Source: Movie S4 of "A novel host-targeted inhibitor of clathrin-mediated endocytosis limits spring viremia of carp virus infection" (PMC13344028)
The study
The authors test cryptotanshinone (CPT), a diterpenoid quinone from the plant Salvia miltiorrhiza, on spring viremia of carp virus (SVCV), an enveloped rhabdovirus, in cultured EPC fish cells (fathead minnow skin) and in juvenile carp. They ask which stage of infection, if any, it affects.

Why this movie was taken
It is the live, single-particle part of an experiment in which the cells, not the virus, are treated with CPT before the virus is added (16 µM for up to 24 h in the methods; the exact time for this movie is not stated). A companion movie shows control cells. Purified virus was labelled with the lipophilic dye DiD, excited at 633 nm and apparently shown here as red spots; the grey image appears to be transmitted light showing the cell. Single panel, confocal microscope, 25°C. The methods give one image every 3 s for up to 10 min; this file has 35 frames, with no printed clock or scale bar.

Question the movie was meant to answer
How do individual virus particles behave over time on a cell pretreated with CPT, and where in relation to the cell are they?

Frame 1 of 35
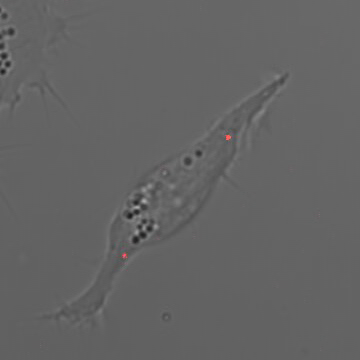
This fish skin cell is the potential host, and the DiD spots are probably single SVCV particles or small clumps, since the dye sits in the viral envelope. In earlier work, rhabdoviruses attach through their surface glycoprotein, and the best-studied one, VSV, is taken up mainly by clathrin-mediated endocytosis before acidified endosomes trigger fusion [PMC3280520]. Motors typically carry such endosomes along the cytoskeleton. Particle motion can hint at the stage: slow or confined drift suits a virus held at the membrane, while fast, directed runs suit motor transport. Because CPT met the cell before the virus did, the movie tests whether a drug-conditioned cell still lets particles progress along this route.

The cell is attached and spindle-shaped, with two tapering processes and fine filopodia or retraction fibres, so it shows no gross rounding or blebbing. Dark round bodies, probably lipid droplets or vesicles, cluster at one end of the cell body, and the neighbouring cell has similar ones. Two clear DiD spots lie within the cell outline, one near the base of each process. The lower one sits only about one and a half spot-widths from the side edge of its process, so it may be close to the membrane. In this projection a particle on the upper or lower membrane would look the same as one inside, so entry cannot be judged yet.

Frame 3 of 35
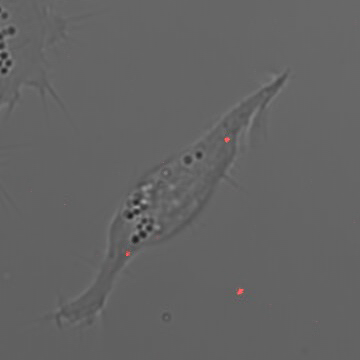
Both cell-associated virus particles stay with the cell and make only short, separate steps, as expected for particles tethered at a fluctuating membrane or confined in small endosomes. The particle in the lower process shifts by most of a spot-width toward the cell body in the first interval, then holds. The upper one holds first, then shifts about half a spot-width inward. The smaller of the two nearby dark droplets jostles about half as far in that interval, so the upper particle's step hardly needs a motor. The lower particle's step could be a brief motor pull or membrane movement, and one step cannot separate them.

A third DiD spot appears in the medium well away from the cell, absent 3 s earlier (taking the 3 s interval from the methods). It is probably unbound virus or a clump diffusing into the thin focal plane.

The pretreated cell remains active, with the thin edge beside its upper process and the tip of its lower process both remodelling within seconds.

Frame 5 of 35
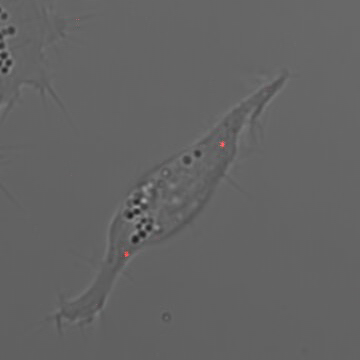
The particle at the base of the upper process makes a second inward step, about one spot-width toward the cell body in one interval, then almost stops. This step is roughly three times the shift of the two nearby droplets, so general jostling of the cytoplasm no longer explains it well. A short motor pull on an endosome is possible, but a particle still outside could move the same way if it rode inward-flowing membrane and cortical actin. The thin edge beside this process folds closer to the cell and its tip draws back slightly, which makes the second option plausible.

The particle in the lower process barely drifts, so it remains tethered or confined. The two particles move independently, which argues against a whole-cell shift.

The particle in the medium is gone by the next frame, as expected for unbound virus: a body of this size typically diffuses several micrometres in 3 s, enough to leave a confocal section.

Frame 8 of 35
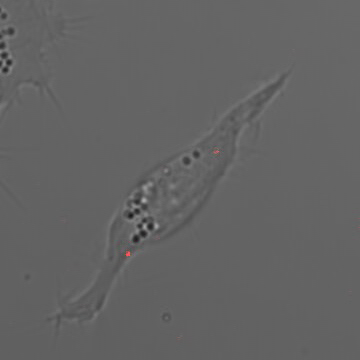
The virus particle at the base of the upper process is now in sustained inward movement. It takes three successive steps toward the cell body, each slightly longer than the last, and covers a little more than one droplet diameter. The nearby droplets shift far less. This persistence makes motor transport of an endosome, probably by dynein along microtubules, more plausible than before. The process tip no longer draws back and even extends slightly, which weakens the idea of a retracting edge pulling the particle in. Rearward actin flow beneath a surface-bound particle remains possible, so entry is still unproven.

The DiD signal of this particle falls by more than half as it travels, whereas the lower particle stays bright and nearly fixed. General bleaching is therefore unlikely; probably the particle is leaving the focal plane. Dye spreading after membrane fusion could also dim it, but nothing here shows that.

A faint signal has stayed at one place near the lower cell edge in every frame so far. It may be another particle held just out of focus, or the cell's own fluorescence.

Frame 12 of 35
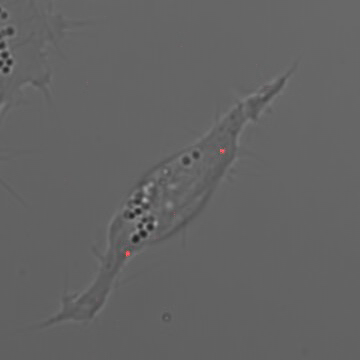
The virus particle at the base of the upper process stops its inward run and drifts back toward the process. It nearly stalls at first, then moves outward, with the largest step last, regaining over half a droplet diameter while the nearby droplets hardly move. Steady rearward actin flow alone would not reverse it. An endosome pulled alternately by dynein and kinesin fits, but so does a loosely held particle wandering on the membrane, so the case for motor transport in my last note now looks weaker.

Its DiD signal stays weak and diffuse, then becomes bright and compact again. That recovery favours movement through the focal plane and argues against dye loss by membrane fusion. The lower particle stays bright and fixed.

Another DiD spot appears at the lower process tip for a single frame, probably a brief contact or a passing particle, without lasting attachment. That tip then remodels from a blunt end into a tapering projection, so the pretreated cell's edge remains active.

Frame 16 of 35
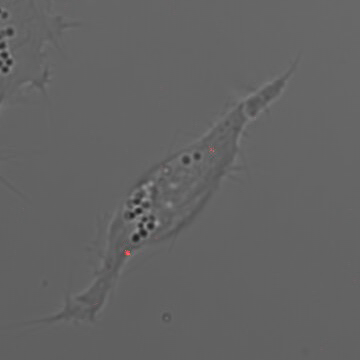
The virus particle at the base of the upper process turns inward again, making a small step, a pause, then two longer steps that together cover about one droplet diameter. The two neighbouring droplets move far less, so the cytoplasm as a whole is not carrying it. In, out and in again is typical of endosomes under alternating dynein and kinesin pull, but a surface particle wandering within a membrane patch could also retrace its path. Its inward steps are slow, with pauses, so motor transport is plausible without being secure.

Its DiD signal again becomes weak and diffuse. Much of the loss comes during the first small step and the pause, before the two longer steps, so the particle can dim while it hardly moves sideways. That suits small shifts in depth, not necessarily one sloping track toward the cell body. The lower particle stays bright and fixed.

The lower process extends a long, thin projection, probably actin-driven, and the ragged edge of the upper process rounds up into a swelling. The pretreated cell's cytoskeleton therefore remains active.

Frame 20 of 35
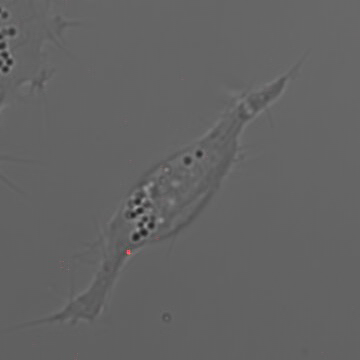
The virus particle at the base of the upper process lingers beside the two droplets, then moves farther in as it almost leaves the focal plane. Over the first three intervals it wanders by less than half a droplet diameter. The smaller droplet shifts about as far but the opposite way, so no motor run is needed here, although shared cytoplasmic flow does not explain it either. In the last interval its DiD signal collapses to a faint trace about three-quarters of a droplet diameter farther in, against the flank of the smaller droplet, as long a step as any so far. The lower particle stays bright, which rules out general bleaching. Because this particle partly recovered after earlier dimming, movement in depth is again the likeliest cause. Dye loss by fusion looks less likely: in HIV and VSV-G pseudovirus work, DiD disperses on fusion at the cell surface but stays as a spot after fusion in an endosome [PMC10510587].

The lower particle remains almost fixed, and its process edge now lies less than one spot-width from its centre, so it sits close against the cell margin. The faint signal at the lower cell edge keeps its place, as an out-of-focus particle or autofluorescent body would. Diffuse spots in the medium last one frame each, probably unbound virus passing by. The upper process lengthens its fine tip while its swollen part shifts slightly inward, so the pretreated cell stays motile.

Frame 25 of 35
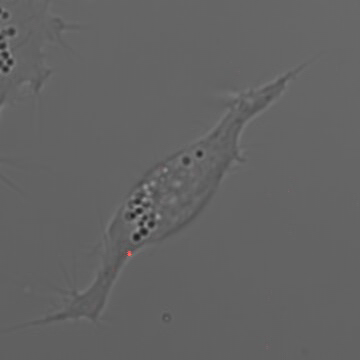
The virus particle at the base of the upper process goes on inward as it fades. In the first interval its faint DiD trace moves by most of a droplet diameter, round the smaller droplet to its far side, while the droplets hardly shift. It then holds there for about three frames, dimming, and by about 72 s only a questionable trace is left, perhaps deeper still. With the step before, this makes two long moves in the same direction, which favours transport into the cell body somewhat, although a particle on the membrane could take the same route. Drift in depth remains the simplest reading of the fading, but the lack of recovery keeps dye loss possible. In DiD-labelled dengue virus, fusion shows as a brightening when crowded dye dequenches [PMC2592694]; no strong brightening appears here, although a brief one could fall between frames.

The lower particle stays bright and shifts by less than its own width, so it remains tethered or confined near the edge of its process. Faint signals farther out in that process and near the upper cell edge keep to fixed places. They may be out-of-focus particles or the cell's own fluorescence.

The upper process thins and lengthens its tip, so the pretreated cell still remodels its cortex, probably through actin.

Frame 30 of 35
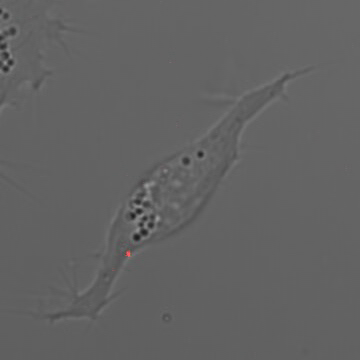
The lower virus particle stays confined at the base of its process, shifting by less than its own width while its DiD signal remains bright and compact. After nearly 90 s without a sustained run, it is probably bound at the membrane, held in a coated pit or sitting in a stalled endosome; a clump could also be slow. This pause alone cannot be credited to CPT, because particles in untreated cells can pause too. The particle from the upper process has not reappeared as a compact spot, so its fate stays unresolved.

The pretreated cell keeps reshaping its edges. The long projection at the lower process tip draws back steadily to a blunter end, while a fine projection grows from the opposite corner and swings toward the cell body, probably by actin turnover. The lower particle barely responds, so it is not coupled to the retracting tip. The ruffled edge of the upper process smooths as its tip lengthens.

A compact DiD spot far from this cell appears for one frame, probably unbound virus drifting past.

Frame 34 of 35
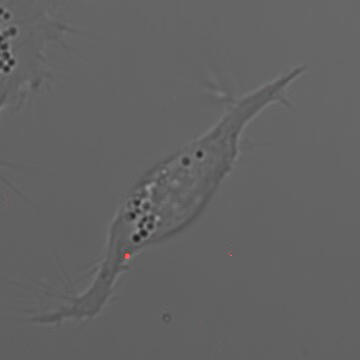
The lower virus particle stays bright and compact, and over four intervals it creeps outward along its process by less than half its own width. The nearest droplets shift the same way by perhaps half as much, so part of this is probably shared cytoplasmic or cortical movement; no motor run is needed. Tethered membrane-bound virus or a stalled endosome both still fit. The upper particle has not returned to focus.

The lower process re-extends its tip while its corner projection disappears, leaving a tapering end, and a small protrusion forms beside the particle. The particle follows neither strongly. The upper process narrows, its fine tip shortens and its side spike lengthens, so actin-driven remodelling probably continues.

Faint specks flash for single frames in cell-free medium too, so some I called passing virus may be detector noise. After about 100 s, these particles show that virus can associate with a CPT-pretreated cell, but not entry; any drug effect needs the control cells.

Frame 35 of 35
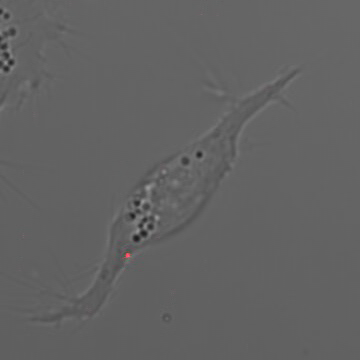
The lower virus particle ends the movie still held at the base of its process, close against the cell's side edge, its DiD signal compact and its position unchanged beyond frame-to-frame flicker. The outward creep in my last note stops but is not undone. It was therefore a small lasting shift, partly shared with the nearby droplets, and not the start of a transport run. The small protrusion beside the particle flattens back into the cell edge within one interval, yet the particle stays put. It is therefore not riding on that protrusion, and is probably anchored to more stable membrane or cortex, or held in a stationary endosome.

The tip of the upper process draws back slightly, so the pretreated cell is still motile. The upper particle has not returned as a compact spot, which leaves its loss unexplained: it may have moved out of focus, detached or lost dye. The speck in the medium is gone, as unbound virus or detector noise would be.

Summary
Rhabdoviruses bind cells through their surface glycoprotein; VSV, the best-studied, enters mainly by clathrin-mediated endocytosis and fuses in acidified endosomes [PMC3280520]. This movie shows only DiD-labelled virus positions relative to one CPT-pretreated cell. Times assume 3 s per frame.

At 0 s, two particles, or small clumps, lay within the cell outline, one at the base of each process. The upper one moved inward until about 24 s, reversed until about 33 s, then moved inward again until about 45 s. After a pause it made two more long inward steps at 54–60 s, past the smaller droplet, ending about four droplet diameters from its start. The droplets beside it moved far less, so motor transport is plausible, although wandering on the membrane also fits. Its signal weakened, partly recovered once, faded to a trace at 57 s and was barely detectable by about 72 s. The lower particle stepped inward early, then stayed confined and bright until 102 s, close against the side edge of its process, probably tethered or in a stalled endosome. The cell stayed spread throughout, and its processes and filopodia kept remodelling, probably through actin turnover.

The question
The movie answers partly. On this pretreated cell, one particle made slow, partly reversible excursions from the base of the upper process into the cell body (frames 1–24), fading from frame 20. The other stayed within about two spot-widths of its start, at the base of the lower process (frames 1–35), its centre coming to lie less than one spot-width from the cell edge. Virus can therefore associate with a CPT-pretreated cell. A single plane cannot separate surface from interior, so entry, fusion and transport remain unproven. In the companion movie of a control cell, the one bright particle also starts near the cell edge, moves inward with reversals, dims, partly recovers and fades to a trace. The upper particle's behaviour is therefore not peculiar to the pretreated cell. The persistently bright, edge-held lower particle has no counterpart there, but with one cell each this cannot show whether CPT pretreatment changes attachment, uptake or trafficking.

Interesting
1. The upper particle dimmed and partly recovered (frames 8–16), while the lower stayed bright. Dimming went with inward movement at first, but the second began mostly during a small step and a pause (frames 12–14), so one tilted track does not explain it all. I am moderately sure about depth changes and unsure about the track. Fast z-stacks with labelled microtubules and endosomes, with and without nocodazole, would test this.

2. The lower particle held its place against the process edge while nearby edges and the process tip remodelled (frames 8–35). It may sit on stable cortex, in a coated pit or in a docked endosome. I am fairly sure of the confinement, not its cause. Clathrin and Rab5 markers, plus a membrane-impermeant quencher if it works on DiD, would separate these.

3. A faint signal stayed at one place near the lower cell edge in almost every frame (frames 1–35), and a few others recurred at fixed places in the cell, so they are not random noise. They may be held particles outside the focal plane, in which case one plane undercounts bound virus. Autofluorescence is just as possible, since the control cell body also gives a diffuse signal in this channel. Z-stacks and virus-free controls, with and without dye, would tell.

